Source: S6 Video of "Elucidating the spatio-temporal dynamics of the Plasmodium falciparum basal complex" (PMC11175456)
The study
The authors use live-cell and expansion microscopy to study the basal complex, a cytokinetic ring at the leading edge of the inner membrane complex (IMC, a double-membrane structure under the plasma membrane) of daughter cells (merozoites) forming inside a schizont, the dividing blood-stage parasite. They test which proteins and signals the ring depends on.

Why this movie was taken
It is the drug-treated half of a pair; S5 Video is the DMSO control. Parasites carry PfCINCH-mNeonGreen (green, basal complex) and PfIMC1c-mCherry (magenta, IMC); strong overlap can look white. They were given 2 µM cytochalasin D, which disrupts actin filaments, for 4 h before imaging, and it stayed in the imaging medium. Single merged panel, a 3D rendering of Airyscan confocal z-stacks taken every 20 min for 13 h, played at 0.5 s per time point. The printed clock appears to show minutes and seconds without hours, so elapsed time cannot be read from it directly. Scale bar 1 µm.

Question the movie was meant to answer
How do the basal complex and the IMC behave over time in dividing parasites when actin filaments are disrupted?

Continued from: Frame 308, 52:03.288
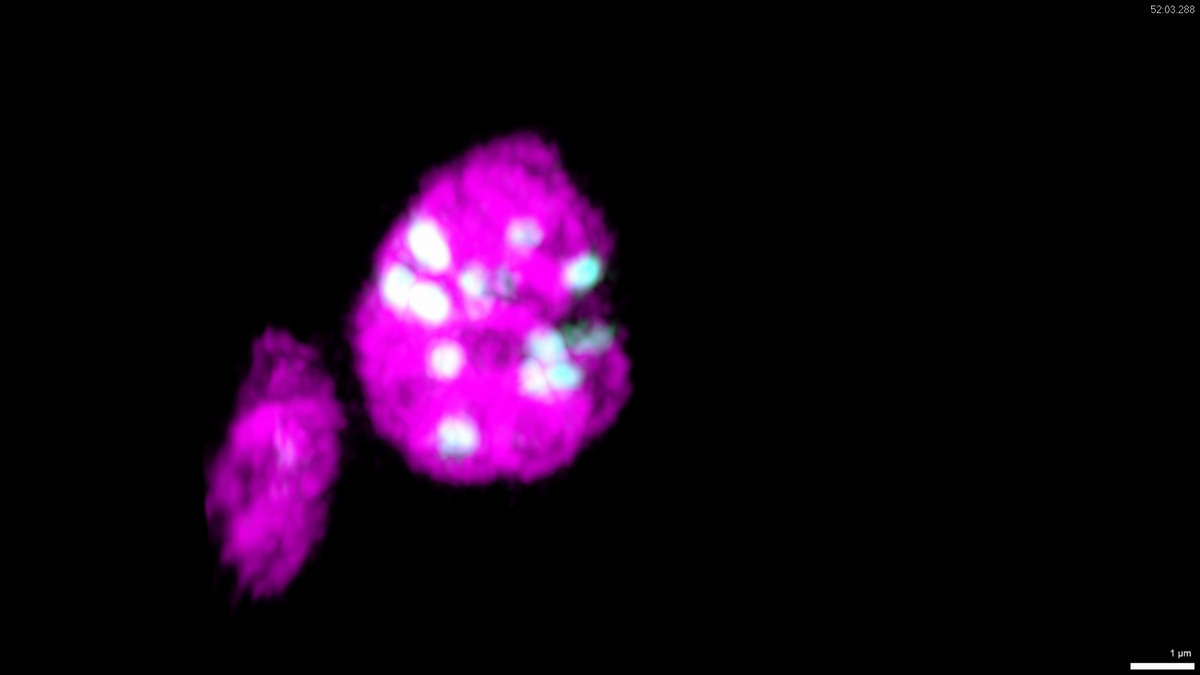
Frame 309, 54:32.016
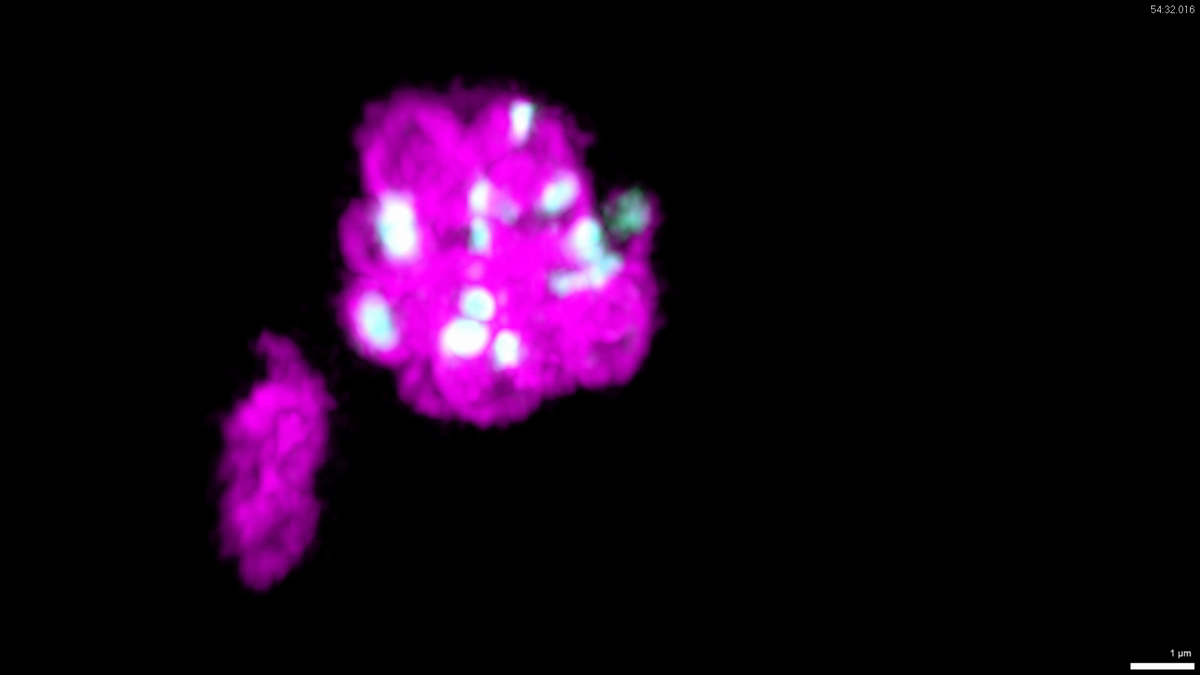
The daughters now look partly individualised, nominally 6 h 40 min into the movie and over 10 h into cytochalasin D. The smooth, almost continuous PfIMC1c domain has become a lobed group, with rounded bulges about 1.5 µm wide and clefts between them, as expected if IMC-bound merozoites are rounding up and loosening from one another. Some lobes could still hold several daughters, and the group stays together, so complete separation and egress are not shown.

The basal complexes stay compact as the daughters re-pack: the tight PfCINCH trio at the upper left gives way to more widely spaced bodies, and none reopens as a wide ring. The bar about 1 µm long on the right could be neighbouring bodies in a row or a less constricted ring seen edge-on.

The faint PfCINCH patch at the right margin is now a speckled, rounded body with little PfIMC1c, possibly PfCINCH left outside the daughters. In the lower cluster PfCINCH is essentially gone while PfIMC1c persists; loss after division or movement out of the cut volume remains possible.

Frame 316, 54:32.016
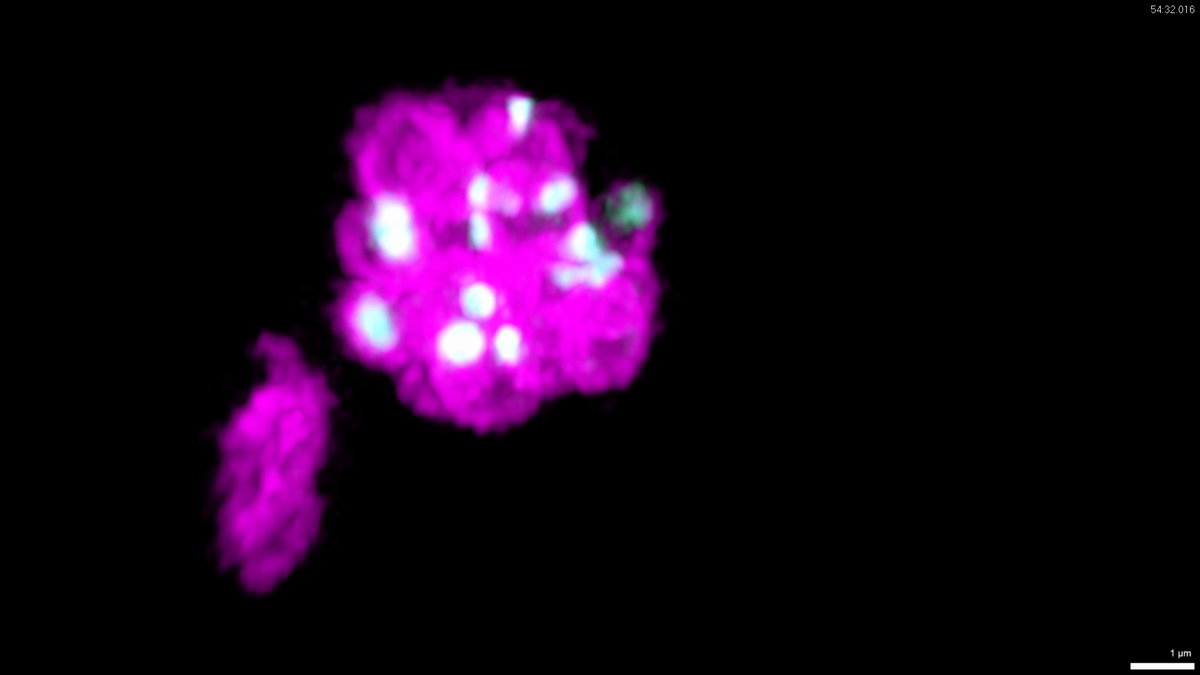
The schizont made no visible progress: the clock is unchanged and both parasites turn slightly as one body, so this is still the same time point. The small turn adds a little detail. Two touching PfCINCH bodies low in the schizont now show a clearer gap, so they are probably the basal complexes of two neighbouring daughters and not one larger, incompletely closed ring. The bar on the right looks shorter and knobbly, which slightly favours several small bodies in a row over a single edge-on ring, though they still overlap.

The PfIMC1c lobes and the clefts between them keep their form as the angle shifts, so partial individualisation of the daughters is unlikely to be a chance overlap in one view, but so small a turn is a weak test. The speckled PfCINCH body remains outside the main PfIMC1c mass, with only a faint PfIMC1c margin, so its identity is still open.

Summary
The schizont builds merozoites together, each within an inner membrane complex (IMC, PfIMC1c) whose open base is rimmed by a basal complex ring (PfCINCH). Times are nominal, at 20 min per clock step from the first frame, which is already two steps past clock zero; the frames cover 20 steps, or 6 h 40 min, not the stated 13 h.

At 04:57 and 09:54 (0–40 min), rings about 1 µm across are open, and their changing shapes fit tilt. PfIMC1c signal rises at every early time point while PfCINCH stays level; by 24:47 (2 h 40 min) it surrounds much of the schizont. At least five rings remain open at 4 h. Rings then shrink together between about 4 and 5 h 40 min, leaving compact bodies at 47:05, later mostly 0.5–0.8 µm across in face-on views from the opposite side. They stay compact at 54:32, when PfIMC1c has become a lobed mass with clefts. The daughters are therefore probably partly individualised, but full closure, separation and egress are not shown.

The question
Basal complex rings persist with actin filaments disrupted (04:57, 09:54), then become compact (47:05) and do not reopen (54:32), while PfIMC1c grows into a broad domain and then lobes. Neither intact rings nor shared contraction therefore appears to need normal actin filaments. In S5 Video (DMSO), rings likewise stay open for hours as PfIMC1c builds up, then narrow over roughly 80 min, so no marked slowing is evident; starting stages may differ, so a delay cannot be measured.

The movie does not itself show that filaments were lost, though in other work 1 µM for 30 min disrupted visible filaments [PMC6688858]. Rings present at the start may have formed before treatment. Resolution, axial blur, late saturation and one main schizont limit claims about closure.

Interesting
1. PfIMC1c rises roughly tenfold on the display before most contraction, at fixed viewpoints and with PfCINCH level. It also rises before contraction in the DMSO control, so this is probably normal maturation: PfIMC1c loads onto an IMC that already exists, as IMC1c does in *P. berghei* [PMC4200347]. Confidence in the rise is high, its size uncertain. Raw intensities with an early IMC marker would test it.

2. Compact basal ends stay scattered in the main schizont, spreading about 0.8 times as widely as PfIMC1c, against about 0.5 in the DMSO control, where they gather at one centre. Actin may help draw daughters together or finish their separation rather than close the ring; parasites lacking actin-1 leave conjoined merozoites [PMC5557482]. Confidence is low, with one schizont each, and the neighbouring cluster does gather centrally. 3D distances in many schizonts would test it.

3. Rings stay open for hours, then many shrink within about 1.5 h, suggesting a shared trigger. A simple calcium trigger gains no support from the companion movies as labelled: rings become compact in the BAPTA-AM movie and stay open to the end in its DMSO partner. Confidence in shared timing is moderate. Ring diameters tracked in 3D with timed kinase inhibition would test it.

